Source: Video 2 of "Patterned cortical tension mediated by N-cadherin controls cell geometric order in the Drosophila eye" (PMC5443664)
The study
The authors use the Drosophila pupal retina, whose repeating units (ommatidia) each contain four cone cells enclosed by two primary pigment cells. They combine genetic mosaics, imaging, laser cutting and modelling to ask how adhesion molecules and actomyosin contractility shape cells. Normally all these cells express E-cadherin, but only cone cells also express N-cadherin.

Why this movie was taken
It is one of the laser nano-ablation experiments used to estimate tension at different contact types. The ommatidium is mosaic: the polar and posterior cone cells lack N-cadherin (NcadM19), while the other two are wildtype. The laser targets a contact between a wildtype and a mutant cone cell. Single grey panel: Ecad::GFP, marking cell contacts at the adherens junctions. The RFP that identifies wildtype cells is not shown, and neither the cells nor the target are labelled in the frames. One frame per 250 ms; printed clock from -1 s to 1 min 27 s, ablation at 0. Scale bar 5 µm.

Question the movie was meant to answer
How do the targeted contact, its two end vertices and the surrounding cells behave after the cut, and over what time?

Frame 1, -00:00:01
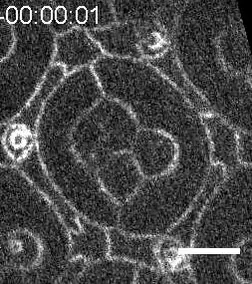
The Drosophila pupal retina is an epithelium in which Ecad::GFP outlines each cell at its adherens junctions. Here two large primary pigment cells wrap a cone cell cluster and meet each other in short contacts at its two ends. Narrow interommatidial cells frame the unit, with bristle groups, seen as intense rings, at some corners.

Cadherins couple neighbouring cells, while cortical actomyosin pulls along their contacts. The balance between adhesion and contractility sets contact length and so cell shape. Cone cells normally add N-cadherin to the E-cadherin shared by all these cells. In this mosaic, the polar and posterior cone cells lack it, so a wildtype–mutant contact has N-cadherin on one side only. Cutting such a contact tests its tension: the faster its end vertices recoil at first, the greater the tension relative to local drag.

One second before the cut, the junctional network is intact and its vertices are joined. The cone cluster is asymmetric, with a rounded cell bulging into one primary pigment cell. E-cadherin signal is uneven, and I can clearly separate only three compartments; the largest probably holds two cone cells whose shared junction is faint or out of focus. Genotypes and the target cannot be read from this frame, and tension cannot be judged from shape alone.

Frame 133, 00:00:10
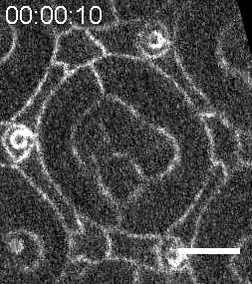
The cone cluster is recoiling after one cone–cone contact was cut. The target runs from the notch in the cone–pigment border, between the rounded, bulging cone cell and the large compartment, to the inner corner of the small end cell. Its E-cadherin is still continuous in the first frame reading 0 s and lost within the next 250–500 ms. Missing signal alone could be bleaching, but the two end vertices also part, from about 2.1 to 2.9 µm by 10 s.

So the contact was probably under actomyosin tension that held both vertices toward each other. The inner vertex goes first and farther: it jumps roughly 0.2 µm within a second and has backed about 0.5 µm into the small cell by 10 s, blunting its corner. The outer vertex moves out only about 0.3 µm, so the notch loses about a third of its depth but is still present. Quick early motion that then slows fits tension released against viscous drag. The rounded cell's bulge barely moves, so the response is local.

Frames pooled over a few seconds show a thin contact crossing the large compartment to the small cell, so it holds two cone cells, making four. The pigment–pigment contacts meet the upper of these two and the small cell, probably the polar–equatorial pair; the target then joins one of that pair to an anterior or posterior cell. Genotypes remain unreadable.

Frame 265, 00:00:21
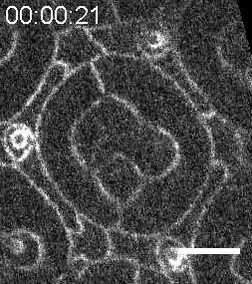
The cone cluster is still yielding to the cut, only more slowly. From 10 to 21 s the two end vertices part by a further 0.2 µm or so, to about 3.1 µm. Most of that is the inner vertex, which keeps backing into the small end cell at roughly 0.02 µm per second, so that cell's corner becomes blunter. The outer vertex moves by less than 0.1 µm, which is close to what can be resolved, and the cone–pigment border keeps a shallow notch. The tension has therefore not been fully spent in the first 10 s: a fast elastic response probably gives way to slow flow of the contacts still attached to the inner vertex.

The rounded cone cell keeps its bulge, so its shape does not depend on the cut contact alone. No E-cadherin line reappears along the target, so neither junction repair nor renewed contraction drawing the vertices together is evident. There is no constricting ring, and the cluster is not shrinking; its outline has if anything grown slightly while the small cell has lost a little area.

The thin contact between the two cells of the large compartment flickers in single frames but persists when neighbouring frames are pooled, so it is a stable junction with little E-cadherin signal.

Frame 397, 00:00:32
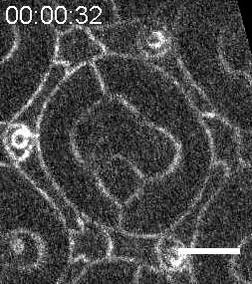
The ommatidium continues a slow recoil rather than resting in a settled balance. Between 21 and 32 s the end vertices of the cut contact part by a further 0.2 µm, to about 3.3 µm, now with both ends contributing about 0.1 µm. The notch on the cone–pigment border becomes clearly shallower and the small end cell's corner rounder, while the rounded cone cell's bulge stays where it was. Fast movement followed by a long, slowing creep fits a viscoelastic network in which the remaining contacts, and probably the cortex beneath them, keep flowing as the load is redistributed.

No continuous E-cadherin line has reformed along the target. In other work on this retina, cut pigment and interommatidial junctions did eventually repair [PMC8180261], so half a minute without repair does not show that this contact has been lost for good.

The cone–pigment border on the far side of the large compartment looks weak in the 32 s frame, but its signal averaged over each second does not drop. That is frame-to-frame noise, not a change of adhesion.

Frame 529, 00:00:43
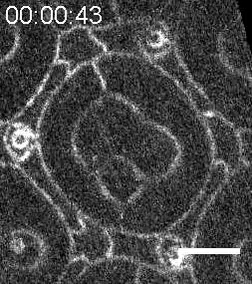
The cut ommatidium keeps creeping, more slowly than before. From 32 to 43 s the end vertices part by only about 0.1 µm, to some 3.4 µm, with each end moving by roughly half of that. The released vertex lies in a shallow notch on the cone–pigment border that is no deeper than at 32 s, so no renewed inward pull is evident. The small end cell's inner corner is now rounded off. The rounded cone cell's bulge holds its place, so the load shed by the cut contact is probably carried along the neighbouring contacts without deforming that cell.

The far-side cone–pigment border has the same average E-cadherin signal across this interval, and the short pigment–pigment contact beyond the small cell is at most slightly dimmer. Their patchiness in single frames, including at 43 s, is mainly noise and says nothing about adhesion.

The thin cone–cone contact inside the large compartment is as strong as before when frames are pooled, whereas nothing comparable crosses the target. The same imaging therefore detects a weak junction that is present and finds none where the laser cut.

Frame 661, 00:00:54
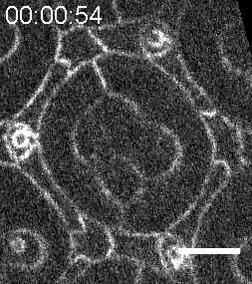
The two ends of the cut contact continue to drift apart, by a further 0.1 µm or so between 43 and 54 s, to about 3.6 µm. At this pace the network is close to its new arrangement but has not stopped. The inner vertex has backed nearly 0.9 µm into the small end cell since the cut, and the outer vertex about 0.6 µm toward the pigment cell, so only a shallow notch remains on the cone–pigment border. That border looks faint at 54 s yet stays connected in the neighbouring frames, so it has not broken. The rounded cone cell keeps its bulge.

The cone cluster as a whole has slowly widened, with its outline enclosing several per cent more area than before the cut while the small cell has become smaller. Probably the large cells relax outward once the contact no longer draws their borders together, although slow growth or drift in focus could add to this.

E-cadherin dims gently along several cluster borders at once, including the rounded cell's, without their ends parting. A shared cause such as focus or bleaching is more likely than loss of any one junction. No E-cadherin line has reformed along the target, so nearly a minute after the cut there is no visible repair.

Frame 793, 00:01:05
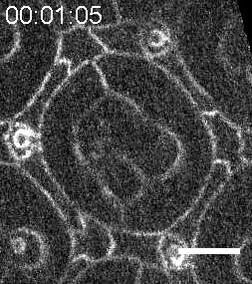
The inner end of the cut contact has nearly come to rest, while the outer end still creeps. Between 54 and 65 s the inner vertex moves by no more than about 0.05 µm, and the cone–pigment border at the released vertex goes outward by a little under 0.1 µm. The ends are now about 3.7 µm apart. The two vertices therefore relax on different timescales: the one held among cone contacts went quickly and has almost stopped, and the one on the pigment-facing border is slower. Different drag or resistance from the contacts attached to each end is a plausible cause, not something this movie tests.

Part of the outer movement is shared by the flanking cone–pigment border, so it is not all recoil of one vertex. The notch is shallow and brief inflections in single frames do not amount to a pull back inward. The rounded cone cell keeps its bulge.

E-cadherin along the small end cell's pigment-facing contacts and the rounded cell's border is weaker than half a minute ago, and no contact moves as it dims. This fits focus or bleaching better than junction loss. No continuous line has rebuilt along the target, while the thin contact between the two cells of the large compartment remains.

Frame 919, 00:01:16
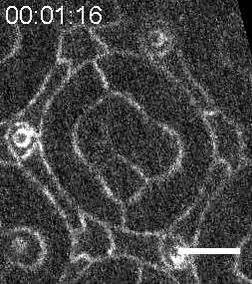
The slow opening of the cut continues from 65 to 76 s at the limit of what can be resolved, by about 0.1 µm, mostly at the pigment-facing side. What changes more is which junctions lie in focus. From about 73–75 s, E-cadherin sharpens around the cone cluster while the interommatidial junctions and bristle group on one side blur. The small end cell's pigment-facing contacts and the pigment–pigment contact beyond it return to about their early brightness, so their earlier dimming was mainly focus, not lost adhesion or bleaching. The far-side cone–pigment border recovers only partly. The small cell's sharper outer corners probably reflect the same shift rather than new tension; its inner corner, where the cut contact ended, is now almost straight.

This clearer view makes the missing target more informative: even with the cluster well resolved, no continuous E-cadherin line crosses from the released vertex, and the shallow notch on the cone–pigment border has not deepened. There is neither junction repair nor a convincing inward pull.

The faint line running inward from the small cell's top is present whenever neighbouring frames are pooled, and it continues across the large compartment. It is the contact between the third and fourth cone cells, and it did not change detectably when the neighbouring contact was cut.

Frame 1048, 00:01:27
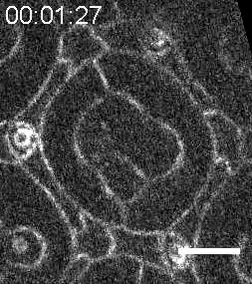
The cone cluster ends the movie still opening very slowly. From 76 to 87 s the ends of the cut contact part by about another 0.1 µm, to some 3.8–3.9 µm against 2.1 µm before the cut. Almost all of this is on the pigment-facing side, part of it shared with the flanking border; the inner vertex is nearly still. Rather less than half of the whole separation had happened by 10 s, so the release was a quick recoil followed by more than a minute of creep. Throughout, the rounded cone cell's bulge stayed in place, so the deformation was concentrated at the two vertices and the borders joining them.

E-cadherin has not rebuilt a continuous line along the target by 87 s, and neither vertex has been pulled back, so this movie shows no repair. Slower repair afterwards cannot be excluded. The small end cell's contacts and the pigment–pigment contact beyond it stay well resolved for most of this interval, while one side of the interommatidial lattice remains blurred.

The cluster contains four cone cells, with a thin contact dividing the large compartment, but their genotypes stay unresolved. Judging this contact's tension relative to other types needs initial recoil speeds compared over many cuts.

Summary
Adherens junctions couple cone and pigment cells, while actomyosin pulls along their contacts; adhesion and contractility together set each cell's shape. Before the cut, Ecad::GFP outlines an intact cluster of four cone cells, notched where the rounded cone cell, the large compartment (two cone cells with a thin contact between them) and a primary pigment cell meet. The contact running inward from this notch loses its E-cadherin at 0 s. Both of its end vertices then retreat. The inner one backs into the small end cell and blunts its corner, quickly at first; the outer one moves toward the pigment cell more slowly, and the notch becomes shallow. Less than half of the opening is done by 10 s, and creep continues to 87 s. The rounded cell keeps its bulge, the cluster outline widens slowly and the small cell shrinks slightly. The released tension was probably redistributed locally through contacts that flow over tens of seconds. No repair is visible by 87 s.

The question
Largely answered for this one cut. The inferred target is visible just before the cut and gone within 0.5 s. Its ends lie about 2.1 µm apart before, 2.9 µm at 10 s, 3.1 µm at 21 s, 3.4 µm at 43 s and 3.8–3.9 µm at the end. The inner vertex moves about 1 µm, half of it by 10 s, and nearly stops after about 55 s. The outer moves about 0.3 µm by 10 s and 0.8 µm by the end, part of it shared with the flanking border. The rounded cell's bulge moves less than 0.1 µm. No repair or renewed contraction appears. The separation supports tension on this contact. In the study's wildtype example, a similarly placed contact opens by roughly 0.4 µm over 26 s, against about 1.1 µm here. That is in the direction expected if N-cadherin normally limits Myosin-II at cone–cone junctions [PMC8180261], but it is one cut of each kind with different junction markers, and the wildtype cut left stubs. Relative tension therefore needs initial recoil speeds from many cuts, and genotypes are unlabelled.

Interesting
1. The rounded cone cell keeps its bulge after the adjoining contact is cut. Its remaining contacts or internal pressure may sustain its shape, rather than the target's tension alone. The observation is secure, the cause a guess. Cutting its pigment-facing contact and imaging Myosin-II would test this.

2. The two ends relax differently: the inner vertex is fast and then nearly still, the outer is slow and still creeping at 87 s. They may meet different drag or resistance from the attached contacts. The difference is clear after drift correction, but the late outer movement may include slow widening of the cluster or changes in focus. Fast z-stacks tracking both vertices, in several ommatidia with and without a cut, would test it.

3. E-cadherin is unequal among cone contacts: strong between the small and rounded cells, weak between the two cells of the large compartment, from before the cut to the end. N-cadherin might influence how E-cadherin is distributed among cone contacts. The unevenness is secure, but the link to genotype is speculative, and depth in the tissue may contribute. E-cadherin measured in z-stacks, with the RFP clone marker and N-cadherin staining, would test it.

